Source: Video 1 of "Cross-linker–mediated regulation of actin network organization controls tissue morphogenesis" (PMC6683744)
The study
The authors examine how the organization of actin networks relates to contractility in living Drosophila embryos during cellularization, when membrane grows inward between cortical nuclei to make cells. They use light to recruit RhoGEF2-CRY2 to the plasma membrane (anchor CIBN::GFP-pm), a tool designed to stimulate Rho1 signalling and myosin-II.

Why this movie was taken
It combines light stimulation with laser ablation of the basal actomyosin network. All embryos express the optogenetic parts and Sqh::mCherry (myosin-II probe, grayscale, 561 nm), seen from the top at the cell base. Four stacked panels, top to bottom: hexagonal phase, dark; hexagonal phase, photoactivated; ring phase, dark; ring phase, photoactivated. Dark panels have adjusted brightness. Red dashed frames and 'before activation' label the photoactivated panels (950 nm two-photon). The network is cut along a line with an 800 nm laser; coloured trails appear to be manual tracks of interfaces beside the cut. Post-cut imaging about every 1 s; a clock in seconds is printed in later frames. Scale bar length not stated in the text available.

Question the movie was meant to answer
How does the basal network move after a laser cut in each phase, with and without prior photoactivation?

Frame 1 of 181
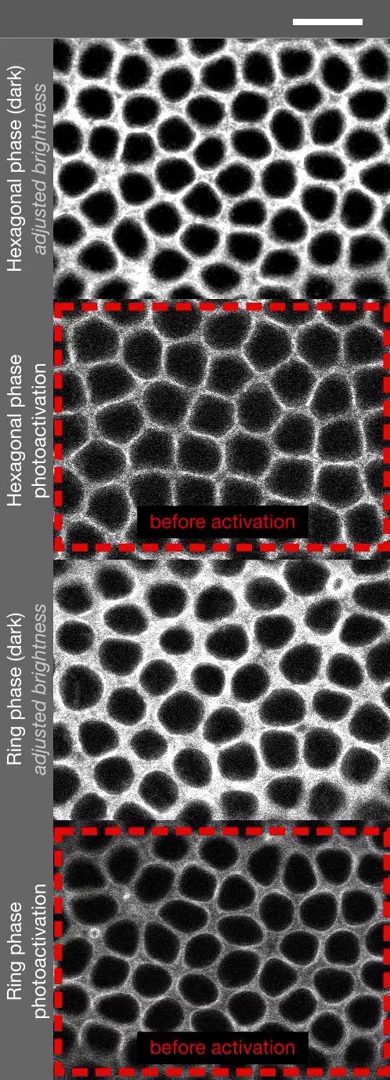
The early Drosophila embryo is one shared cytoplasm with thousands of nuclei beneath its surface, and it is now building walls between them. Membrane furrows grow inward, and their leading edge carries actin and myosin-II, which Sqh::mCherry marks. Each dark opening is the still-open base of one forming cell. From other work, this basal network first links neighbours as a continuous hexagonal array, then reorganizes into one ring per cell that constricts to narrow the base. RhoGEF2 normally activates Rho1, which promotes myosin activation through Rok and actin assembly through formins; light-driven recruitment should boost both.

No panel has been cut, and the two framed embryos are not yet activated, so these are starting states. In the framed hexagonal embryo, myosin follows thin, fairly straight edges shared by neighbours and meeting at vertices, as expected for a connected, tensed mesh. In the ring-phase embryos, the bases are rounder and separated; in the framed one, myosin lines each opening, with weaker signal between. The dark hexagonal embryo already has rounded openings and thick borders, so it may be somewhat further along. Brightness adjustment rules out comparing myosin amounts between panels. Recoil after the cut will test how much tension each network carries and how it is transmitted between cells.

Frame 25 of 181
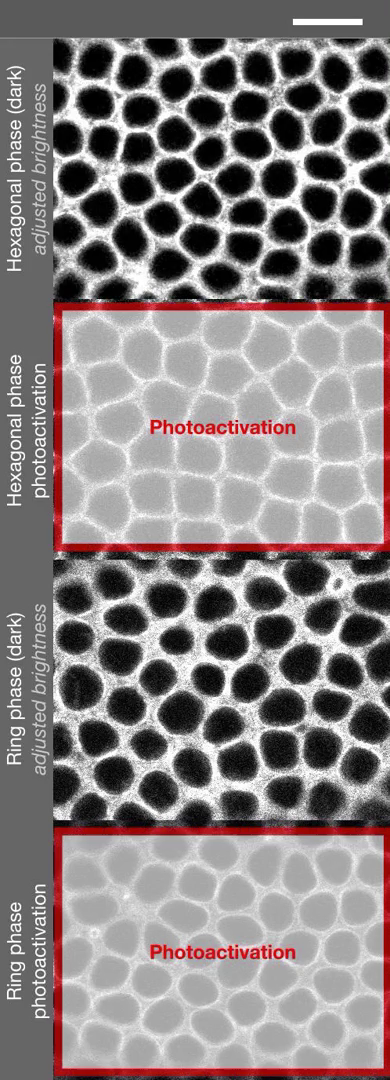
The two framed embryos now receive the light meant to start Rho1 signalling, but no network has visibly responded yet. In all four embryos, the cell bases keep the same outlines, neighbours and myosin-lined borders. The pale veil over the stimulated embryos is an overlay, so it does not report myosin recruitment. The same image seems to be held through this stretch, so the lack of change says little about how fast the tissue responds.

In other work, light-activated CRY2 binds membrane-anchored CIBN within seconds. Here that should carry RhoGEF2 to the plasma membrane, where it can load Rho1 with GTP. Rok would then activate myosin-II while formins add actin, steps that usually build up over tens of seconds or longer. Neither RhoGEF2 nor active Rho1 is imaged, so this chain is inferred. Its first visible sign should be a change in Sqh::mCherry or in the shape of the openings after stimulation.

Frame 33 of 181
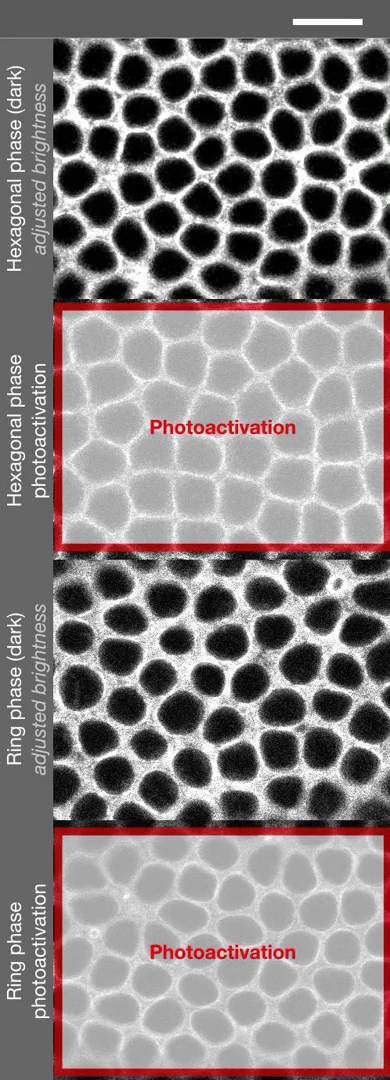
The basal networks show no new behaviour here: in all four embryos every cell base keeps its outline, its neighbours and its myosin-lined border. The stimulated embryos appear to be shown as the same held pre-activation image, so this stillness cannot mean that Rho1 signalling failed or that myosin-II is slow to respond. RhoGEF2 recruitment and any downstream rise in contractility are probably under way in the embryo during this step, but they are not recorded in what we see.

The dark embryos are equally static and uncut, so they still serve only as starting states. The first informative images will be those taken after stimulation, when Sqh::mCherry along the edges and rings, and the size of the openings, can be compared with these outlines.

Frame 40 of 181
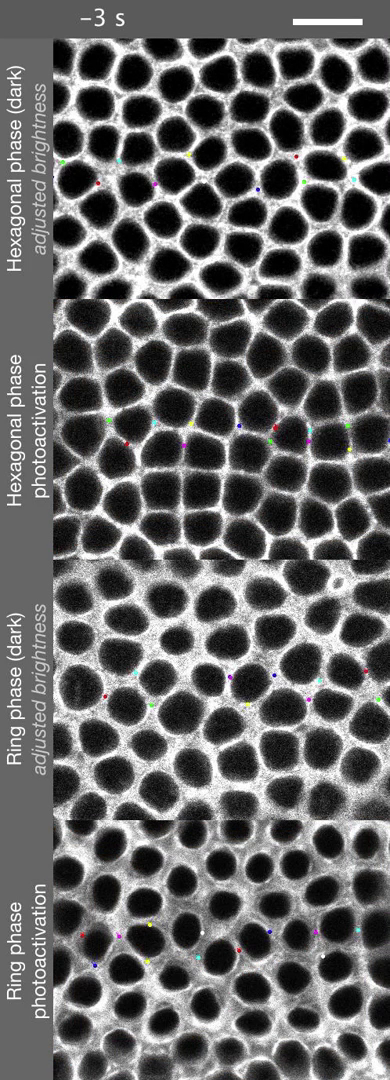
The stimulated ring-phase network has probably contracted, as expected if recruited RhoGEF2 switched on Rho1 and then myosin-II. Its openings are about a fifth smaller in area than before activation while the distance between neighbouring bases has not clearly shortened, so each ring seems to have tightened and broad myosin-containing material now lies between rings. In the hexagonal phase the openings are also about a fifth smaller and rounder, but neighbouring bases sit roughly a tenth closer together, which accounts for nearly all of that loss. The mesh therefore seems to have drawn together as a whole, unless it is viewed at a different depth; neighbours still share edges.

Sqh::mCherry along both stimulated networks is brighter than before activation, more so in the ring phase, while the openings stay equally dark. That fits myosin recruitment, if display and imaging settings were kept. Normal progression could contribute, since the stimulation period was not recorded. The dark embryos keep essentially the same outlines and brightness. The clock reads 3 s before ablation, so no network is cut, and the marked interfaces give the positions from which recoil will be measured.

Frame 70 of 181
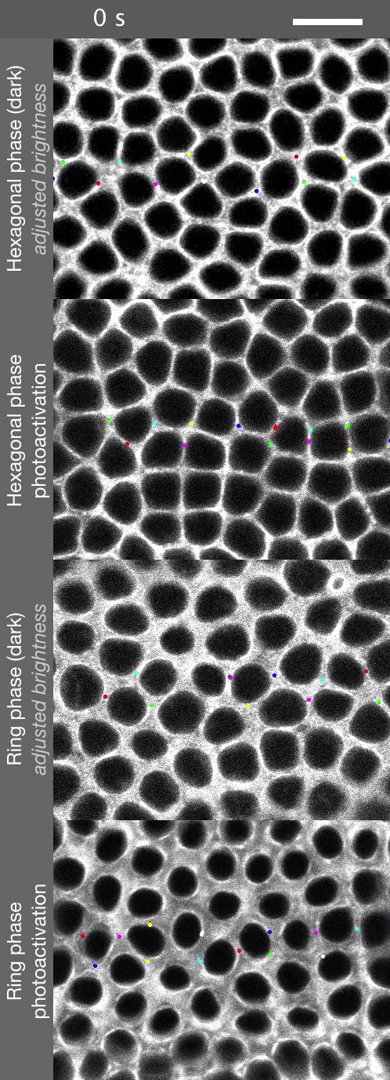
The stimulated ring-phase network is still contracting in the last 3 s before the cut, while the other three are close to mechanical balance. Its openings lose about 6% of their area between −3 and 0 s, with the bases staying in place, so each ring seems to tighten around its own cell. A slow drift in depth could mimic this, but the openings of the dark ring-phase embryo, imaged the same way, do not change. In the stimulated hexagonal mesh the loss is only about 1%, and the dark hexagonal embryo shows none. Rho1-driven contraction therefore seems to be under way at a visible rate mainly where rings are already separate. Stillness elsewhere does not mean tension is low, because opposing pulls in a connected mesh can cancel.

The clock now reads 0 s, the time of ablation, but no gap or coordinated recoil is visible in any network. A few marked interfaces in the stimulated ring-phase embryo have short trails pointing in different directions, too little to call recoil. Because the bases themselves hold their positions, rapid movement away from the line in the next seconds could be attributed mainly to release of stored tension.

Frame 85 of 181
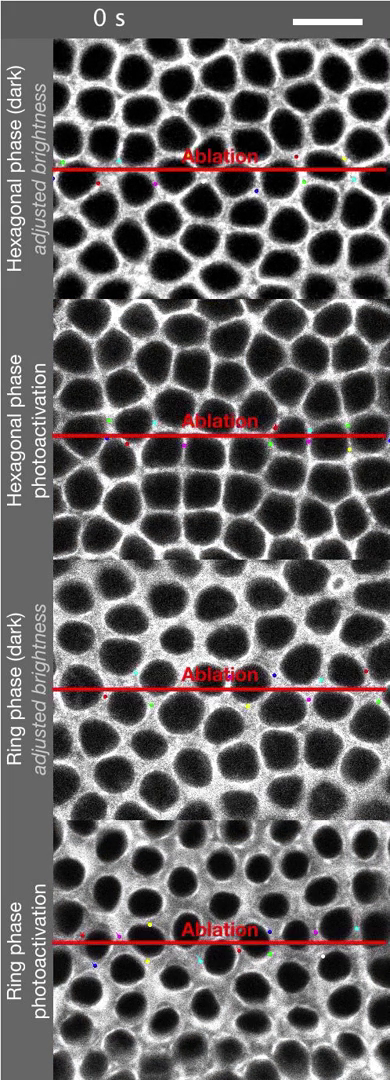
The basal networks are still in their pre-cut state. The clock stays at 0 s, and every cell base keeps its outline, neighbours and myosin border, with interfaces at the same positions. The image appears held while the ablation line is drawn on, so this stillness does not mean that a cut failed to release tension.

The planned cut crosses a row of cell bases in each embryo. In the hexagonal mesh it should sever borders shared by neighbours, breaking a path that probably carries force over several cells. In the ring phase it should break individual rings as well as the material between them. If that material couples the rings, neighbouring tissue should pull back from the line. If the rings are mechanically isolated, the response should be smaller and more local, even if each ring is strongly contractile. Recoil speed also depends on drag, so faster movement after photoactivation would suggest, but not alone prove, higher tension.

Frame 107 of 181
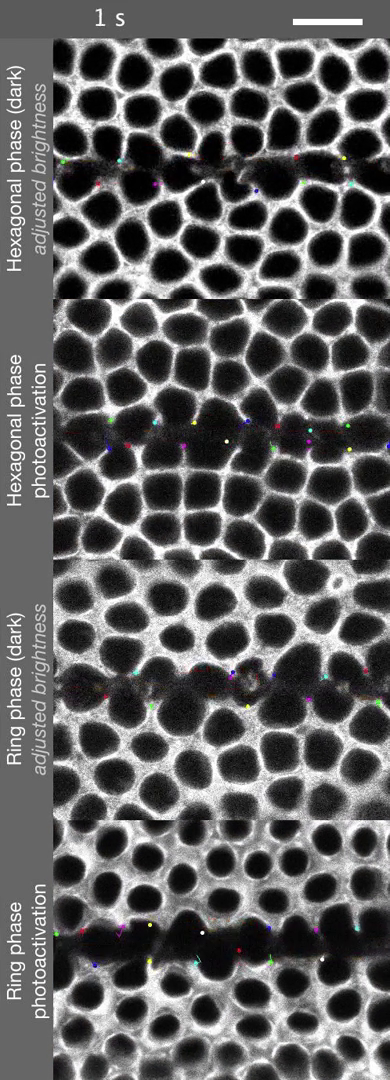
The cut has severed all four basal networks, and the stimulated ring-phase network recoils most strongly. By 1 s, Sqh::mCherry has disappeared from a strip along the line, so the row of cut openings appears joined. Bleaching can also darken that strip, so movement of intact tissue is the better evidence for released tension.

In the stimulated ring phase, intact bases flanking the cut have already separated by about a fifth of the spacing between bases, the second row moves almost as far, and these rings stay round. Thus the rings were not mechanically isolated: the myosin-containing material between them probably carries tension across several cells. The dark ring-phase embryo does the same on a smaller scale, its flanking rows separating a little under half as far, so rings hold some tension without light. The stimulated hexagonal mesh moves less again, and the dark hexagonal mesh scarcely at all.

Such fast movement is probably elastic release of tension already stored, since Rho1-driven myosin recruitment would be slower. Photoactivation probably raised that tension, although weaker drag or a more severe cut could also contribute.

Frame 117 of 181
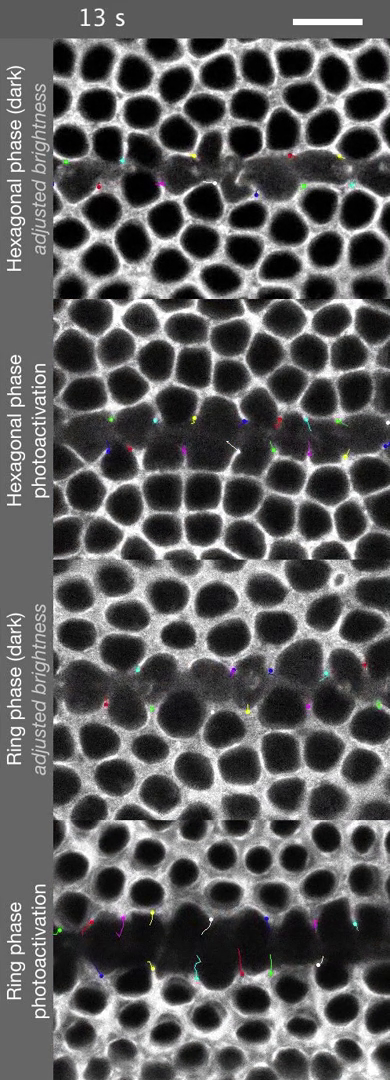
The photoactivated ring-phase network recoils quickly at first and then keeps opening more slowly. About three quarters of the separation reached by 13 s is there by 6 s, and by 13 s interfaces across the cut have parted by roughly 0.6 of the spacing between bases. This fast-then-slow course fits elastic recoil slowed by drag from cytoplasm and attached membrane, but the network has not settled. Flanking bases move outward as intact rings and slightly farther than their outer neighbours; on one side the more distant bases have become about a tenth smaller, so the surrounding material takes up displacement or keeps contracting.

The photoactivated hexagonal mesh parts by about half as much, nearly all of it within 6 s, then almost stops. The dark ring-phase embryo parts by a little less than that but is still moving at a steady pace, while the dark hexagonal mesh hardly opens. Ring organization therefore seems to permit sustained outward movement even without light, and light adds a fast component in both phases. Recoil alone cannot separate tension from drag.

A diffuse Sqh::mCherry signal returns within the strip of both dark embryos and of the stimulated hexagonal mesh without re-forming borders, probably unbleached cytoplasmic myosin diffusing in rather than repair.

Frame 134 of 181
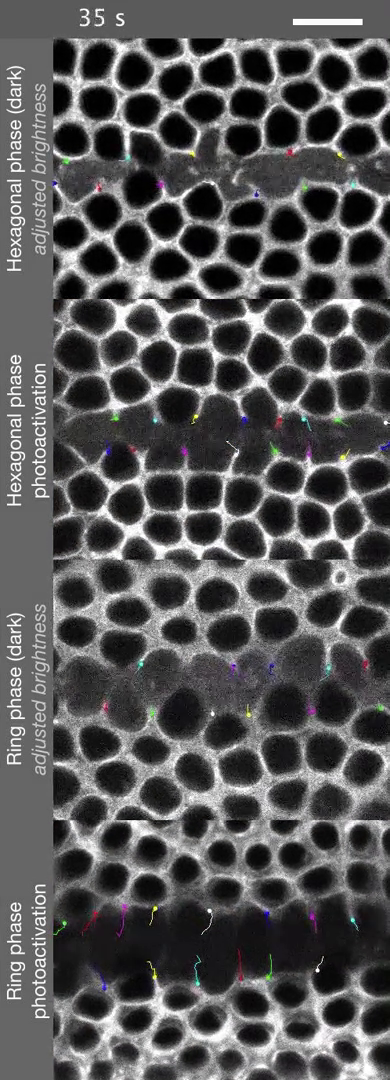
Both ring-phase networks go on opening between 13 and 35 s, while the hexagonal meshes barely part, and none shows repair. In the stimulated ring phase, interfaces across the cut separate by a further quarter or so of the spacing between bases, which is slower than the first recoil but far from standstill. The dark ring phase also keeps opening, and its total separation now exceeds that of the stimulated hexagonal mesh. Such long movement, outlasting the elastic recoil, could be viscous flow under remaining tension or continued contraction of the intact rings.

The stimulated hexagonal mesh responds differently: its margins are almost still, yet its intact openings have shrunk by about a tenth since the cut and become rounder. The dark hexagonal openings change much less, so light-driven Rho1 signalling is probably still tightening each base without pulling the cut apart.

Diffuse Sqh::mCherry continues to fill the strips of the dark embryos and of the stimulated hexagonal mesh, spreading into bases beside them. It forms no new borders, so diffusion of unbleached myosin still fits best. The stimulated ring-phase strip brightens only slightly, perhaps because more of its myosin is bound in the network or because bleaching was deeper there.

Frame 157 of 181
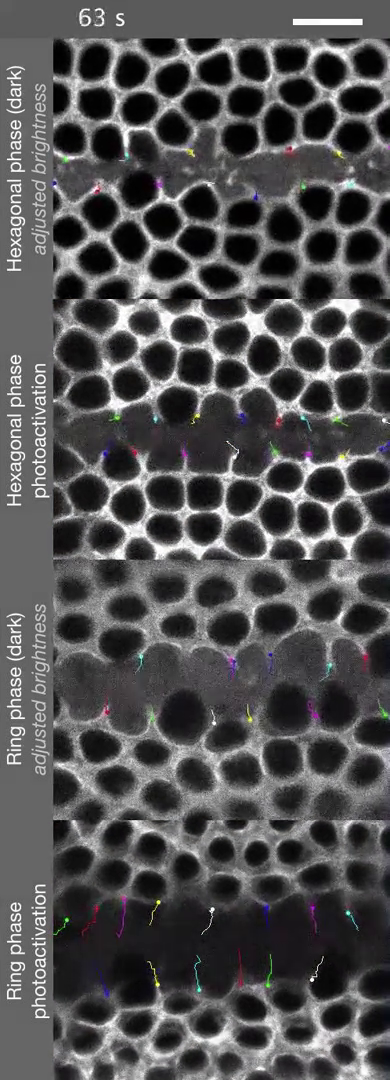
Both ring-phase networks keep opening between 35 and 63 s, and the dark one now does so nearly as fast as the stimulated one. In each, interfaces across the cut part by roughly a further quarter to a third of the spacing between bases. Light is therefore not needed for this slow phase; it fits rings that pull outward and yield slowly, through viscous flow or their own ongoing constriction.

The stimulated hexagonal mesh is almost still at its cut edges but is contracting inside. Its intact openings are now 10 to 20% smaller than before the cut, rounder, and framed by thicker myosin. Its Sqh::mCherry signal holds up while the other three embryos dim, as expected if recruitment of myosin offsets bleaching, although a change in depth could contribute. In the dark hexagonal embryo the openings keep nearly their size; rows on one side shift away together, which looks more like tissue displacement than local recoil.

Sqh::mCherry outlines the scalloped margin of the opened dark ring-phase bases, but hardly more strongly relative to the network behind it than at 35 s, so myosin gathering at the free edge is not shown. No margin draws back across the cut, and no severed border re-forms.

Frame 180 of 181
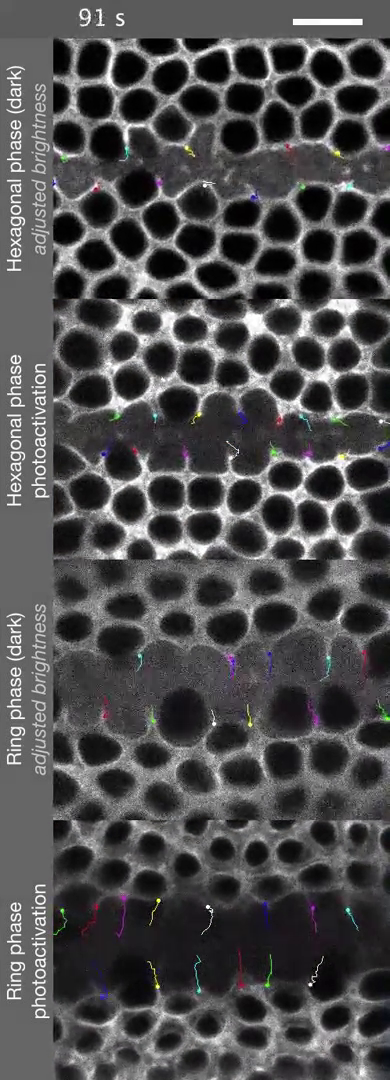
The ring-phase networks slow down between 63 and 91 s, and the stimulated one ends with the widest gap. Its interfaces now part at about a third of their former rate, so any remaining Rho1-driven pull is nearly matched by drag and elastic resistance. The dark ring phase is still creeping slightly and has reached well over half of that separation without light. Three bases beside its cut stay dark and have grown by more than half in area since the cut, perhaps because their rings were cut and relaxed.

The stimulated hexagonal mesh holds its margins but goes on contracting: its intact openings are 15 to 25% smaller than before the cut, and many look like separate rounded rings. In an unstimulated embryo of the same study, openings change by only a few per cent in 1.5 min around the normal hexagonal-to-ring transition, so this is probably a response to light, although slightly softer focus could exaggerate it. In the dark hexagonal embryo, Sqh::mCherry faintly fills two bases beside the cut whose borders persist, fitting leakage of cytoplasmic myosin rather than repair.

Overall, light and ring organization together gave the fastest and largest opening, rings alone a slow one, and light in the hexagonal mesh mainly local contraction with little opening. Actin organization could explain this, but actin is not imaged.

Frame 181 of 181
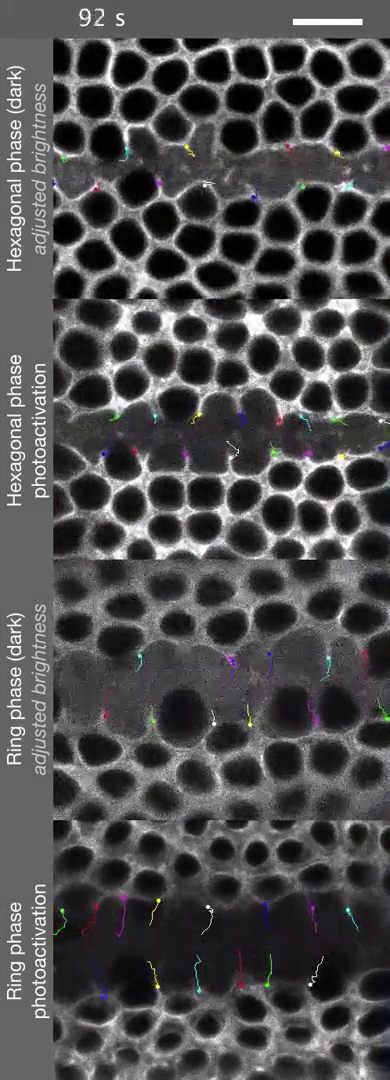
None of the four networks moves measurably in this last second: intact cell bases keep their shapes and neighbours, the marked interfaces hold their positions, and no severed border re-forms. One second is too short to show slow constriction or repair, so this is consistent with a near balance of forces but does not show that myosin has stopped pulling. In the stimulated ring phase, the wide gap persists between intact rings, as expected if their outward pull is now met by elastic resistance in the surrounding tissue.

The final state separates two outcomes of stimulation: rings that have pulled a wide gap apart, and a hexagonal mesh whose bases have tightened while its cut edges stayed close together. The difference fits network organization setting how myosin activity becomes long-range pull, but actin is not imaged, and one embryo per condition cannot exclude differences in drag, cut severity or stage.

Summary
During cellularization, membrane furrows divide the embryo's shared cytoplasm into cells, and actomyosin at their leading edges frames each open cell base. Before the cut, Sqh::mCherry followed shared borders in the stimulated hexagonal embryo and rounder, separated rings in the ring phase. By 3 s before ablation, the photoactivated ring openings were about a fifth smaller without their bases drawing together, while the hexagonal mesh looked drawn together as a whole. This fits RhoGEF2 activating Rho1 and then myosin-II, although neither RhoGEF2 nor Rho1 was imaged. From −3 to 0 s the stimulated rings shrank a further 6% or so, while the other networks were nearly still. After the cut, photoactivated ring-phase tissue retracted on both sides: about a third of its final separation came within 6 s and half within roughly 16 s, then it crept until about 70 s. The dark ring phase opened steadily from the first second, to nearly two thirds of that distance. The stimulated hexagonal mesh parted briefly and little, but its intact openings kept shrinking, by 15 to 25% by 92 s. The dark hexagonal mesh opened least. No severed border re-formed.

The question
The photoactivated ring-phase network moves fastest and farthest (frames 107–157) and holds a gap that widened by more than one base spacing (frame 181). The dark ring phase moves more slowly but for longer, passing the stimulated hexagonal mesh by about 35 s (frame 134). The photoactivated hexagonal mesh recoils within about 6 s, by much less, then nearly stops; the dark hexagonal mesh opens slightly and late, partly because one side shifts as a whole. The movie answers clearly how these four networks moved. It answers only partly why: early recoil fits higher stored tension when Rho1 stimulation meets ring organization, but drag, cut severity or stage could contribute. The dark hexagonal embryo already had rounded openings, and each condition is one embryo.

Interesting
1. In the dark ring phase, three bases beside the cut stay dark and grow by more than half in area by 92 s, while neighbours fill with diffuse Sqh::mCherry. Cut rings may relax and widen their bases, and membrane may still limit myosin entry. Confidence is good for the pattern, low for the cause. Imaging a membrane marker and an injected dye in depth would test it.

2. The stimulated hexagonal mesh keeps contracting after the cut, with rounder openings, thicker borders and myosin signal that does not fade as in the other embryos, yet its cut edges hardly part. Bases may tighten individually while the mesh between them carries little net pull, or stiff shared borders may resist it. I am fairly sure of the contraction, less of its cause. Compare uncut stimulated embryos, or inhibit Rok just after cutting.

3. The dark ring phase has a modest early recoil followed by a long, nearly steady opening. This could be low stored tension followed by continuing constriction, or greater drag slowing release. Confidence is low on the cause. Fitting recoil curves across many embryos, with and without myosin inhibition, could separate these.

